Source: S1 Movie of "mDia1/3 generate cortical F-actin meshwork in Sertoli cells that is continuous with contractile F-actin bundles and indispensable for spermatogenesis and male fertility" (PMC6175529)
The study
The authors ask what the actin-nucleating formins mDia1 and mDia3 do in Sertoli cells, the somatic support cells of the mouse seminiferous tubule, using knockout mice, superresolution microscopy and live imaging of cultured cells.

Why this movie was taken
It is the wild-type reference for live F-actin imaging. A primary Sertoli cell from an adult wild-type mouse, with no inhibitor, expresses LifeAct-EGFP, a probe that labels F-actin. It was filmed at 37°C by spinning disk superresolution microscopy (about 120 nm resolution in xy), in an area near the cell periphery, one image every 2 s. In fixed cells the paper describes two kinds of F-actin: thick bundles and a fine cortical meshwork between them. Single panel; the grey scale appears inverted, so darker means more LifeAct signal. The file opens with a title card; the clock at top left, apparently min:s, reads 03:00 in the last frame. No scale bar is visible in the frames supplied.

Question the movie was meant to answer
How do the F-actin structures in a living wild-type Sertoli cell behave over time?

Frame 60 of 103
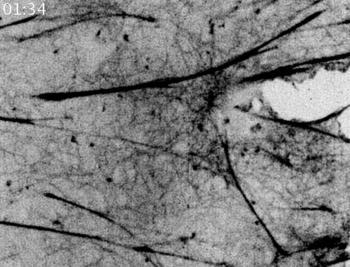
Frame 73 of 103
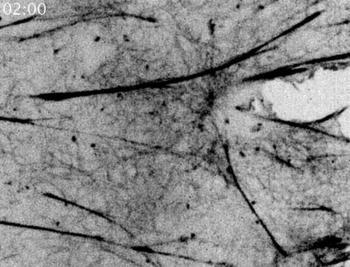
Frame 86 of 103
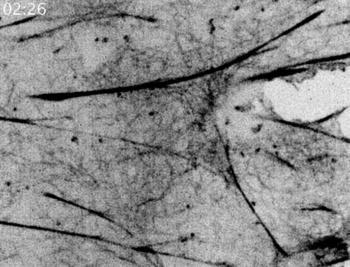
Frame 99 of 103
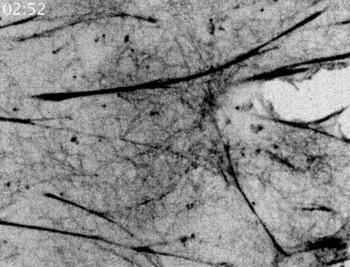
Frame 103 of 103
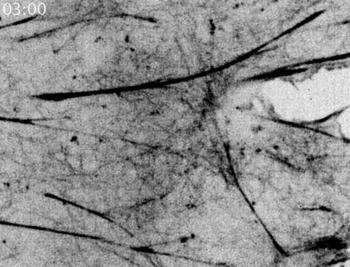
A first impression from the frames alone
A forked wavy strand assembles within seconds, loses one limb, then thickens and smooths. Seen: a strand absent at 02:18 is visible by 02:24-02:26 with two upper limbs. The steeper limb is gone by about 02:40, and the rest reads as one denser, smoother line still present at 03:00. Inference: this may be an early step in turning mesh into a bundle, by selecting one path and crosslinking or pulling it straight. It outlasts the transient strands nearby, but the movie ends before its fate is known, and entry into the focal plane could mimic its fast appearance.

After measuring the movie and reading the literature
A branched actin strand appears and partly persists
In one living testis support cell, one branched actin strand appears within about four seconds and a branch fades within about twenty seconds; the stem lasts until the movie ends and gains actin in parts, but does not measurably straighten or become a smooth bundle.

This is one event in one cell. No z-stack, myosin label, longer recording or knockout LifeAct movie is available, so its cause is untested.

The first reader saw a forked strand assemble in the cortical actin mesh, lose a limb, then thicken and smooth, perhaps as an early step in making a bundle. The appearance and limb loss hold. Smoothing does not, and thickening is partial.

On a fixed path the lower stem rises from 12.4 +/- 4.3 grey levels to 60 between frames 84 and 86, about 4 s. Drift is at most about half a pixel and the display steps fall at other frames. The site was not wholly empty: a faint patch near the branch point was visible in frames 73-76 and faded. The steep limb starts before the stem and reaches baseline by frames 95-100.

Later, the chord-to-path ratio goes only from 0.957 to 0.962 and the largest bend from 6.2 to 6.1 px. The lower stem gains about 25% contrast, but the upper stem and the middle of the surviving limb do not gain. About 2 of 46 comparison mesh lines gained as much. The final strand is beaded, and looks cleaner mainly because side limbs are gone. The stem lasts at least 36 s; 0.9-1.4% of mesh runs last that long, though most of those runs are flicker and the strand was picked by eye.

No surrounding ring out to 22 px lost signal as the strand appeared. This argues against gathering of neighbouring mesh and fits local growth or recruitment. But those rings darkened slightly, which a local shift toward focus would also produce.

The source paper describes S1 as static bundles within a turning-over mesh and measures fast strand elongation (Fig 3); fixed-cell images show mesh continuous with bundles (Fig 4A). It does not follow this event. Actin nodes that fork, split, merge and extend filaments within seconds were reported in NRK cells with the same class of microscope. Bundles arising from cortex, usually collapsing when the myosin pulse ends, are known in U2OS cells and fibroblasts.

I read this as a clear, longer-lived case of mesh growth and turnover (about 60%), with focal entry (about 20%) and an early bundle (about 13%) not excluded. Faster z-stacks with labelled myosin II over several minutes would decide: a bundle precursor should gain myosin and straighten, whereas a mesh strand should disperse.

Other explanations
1. Local entry of a strand or patch of cortex into the focal section, about 20%. For: single plane, sudden appearance, slight darkening of the surrounding mesh out to 22 px. Against: limbs begin and end at different times; by eye neighbouring bundles and spots do not change focus together. Not excluded.
2. Early stage of mesh-to-bundle conversion (the reader's view), about 13%. For: at least 36 s persistence, lower-stem gain reached by only about 2 of 46 mesh lines, left extension toward an existing bundle tip. Against: no straightening, little widening, beaded form, parts of the line not gaining. Fate and myosin unseen.
3. Gathering or zippering of neighbouring filaments, about 5%. For: surviving limb shifts sideways about 3 px in frames 84-87 (strip image). Against: no surrounding ring loses signal; the steep limb fades near x = 171 without sweeping across.
4. Display or compression artefact, under 2%: display steps fall at other frames and static bundles are flat or slightly down.

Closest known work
PMC5708734 (opened, selected passages), nearest: LifeAct superresolution in NRK cells, including an Olympus SD-OSR; actin clusters act as mesh nodes, elongate, fork, split, merge, shrink, and extend to grow a filament and connect mesh over 1 s to tens of seconds; movement needs myosin II. Left over here: a different cell type and a longer strand whose stem lasts at least 36 s.
PMC6175529 (source, opened): same cell type and probe; rapid elongation of mesh strands measured. Differs: no fork, limb loss or persistence followed.
PMC7877910 (opened, selected passages): bundles arise de novo from ventral cortex with myosin IIA pulses in U2OS cells and MEFs; most pulses are transient and the bundle collapses. This is the established form of the reader's hypothesis. Differs: myosin and adhesion markers, migrating cells, mostly 30 s imaging.
PMC11524191 (opened, selected passages): mDia1/3 build fibroblast cortex; no such event in passages read.

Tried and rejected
Scale from matching S2 into S1: best r 0.67 at the smallest size, not credible. Tip tracking: filling order unresolved. Free path contrast of limb A: baseline about 30 because the path follows other mesh; replaced by a fixed path. 'rightcurve' reference missed its structure and was dropped. Claim that the event is unique: dropped, threshold-dependent. Earlier flank measure to 9 px extended to 22 px.

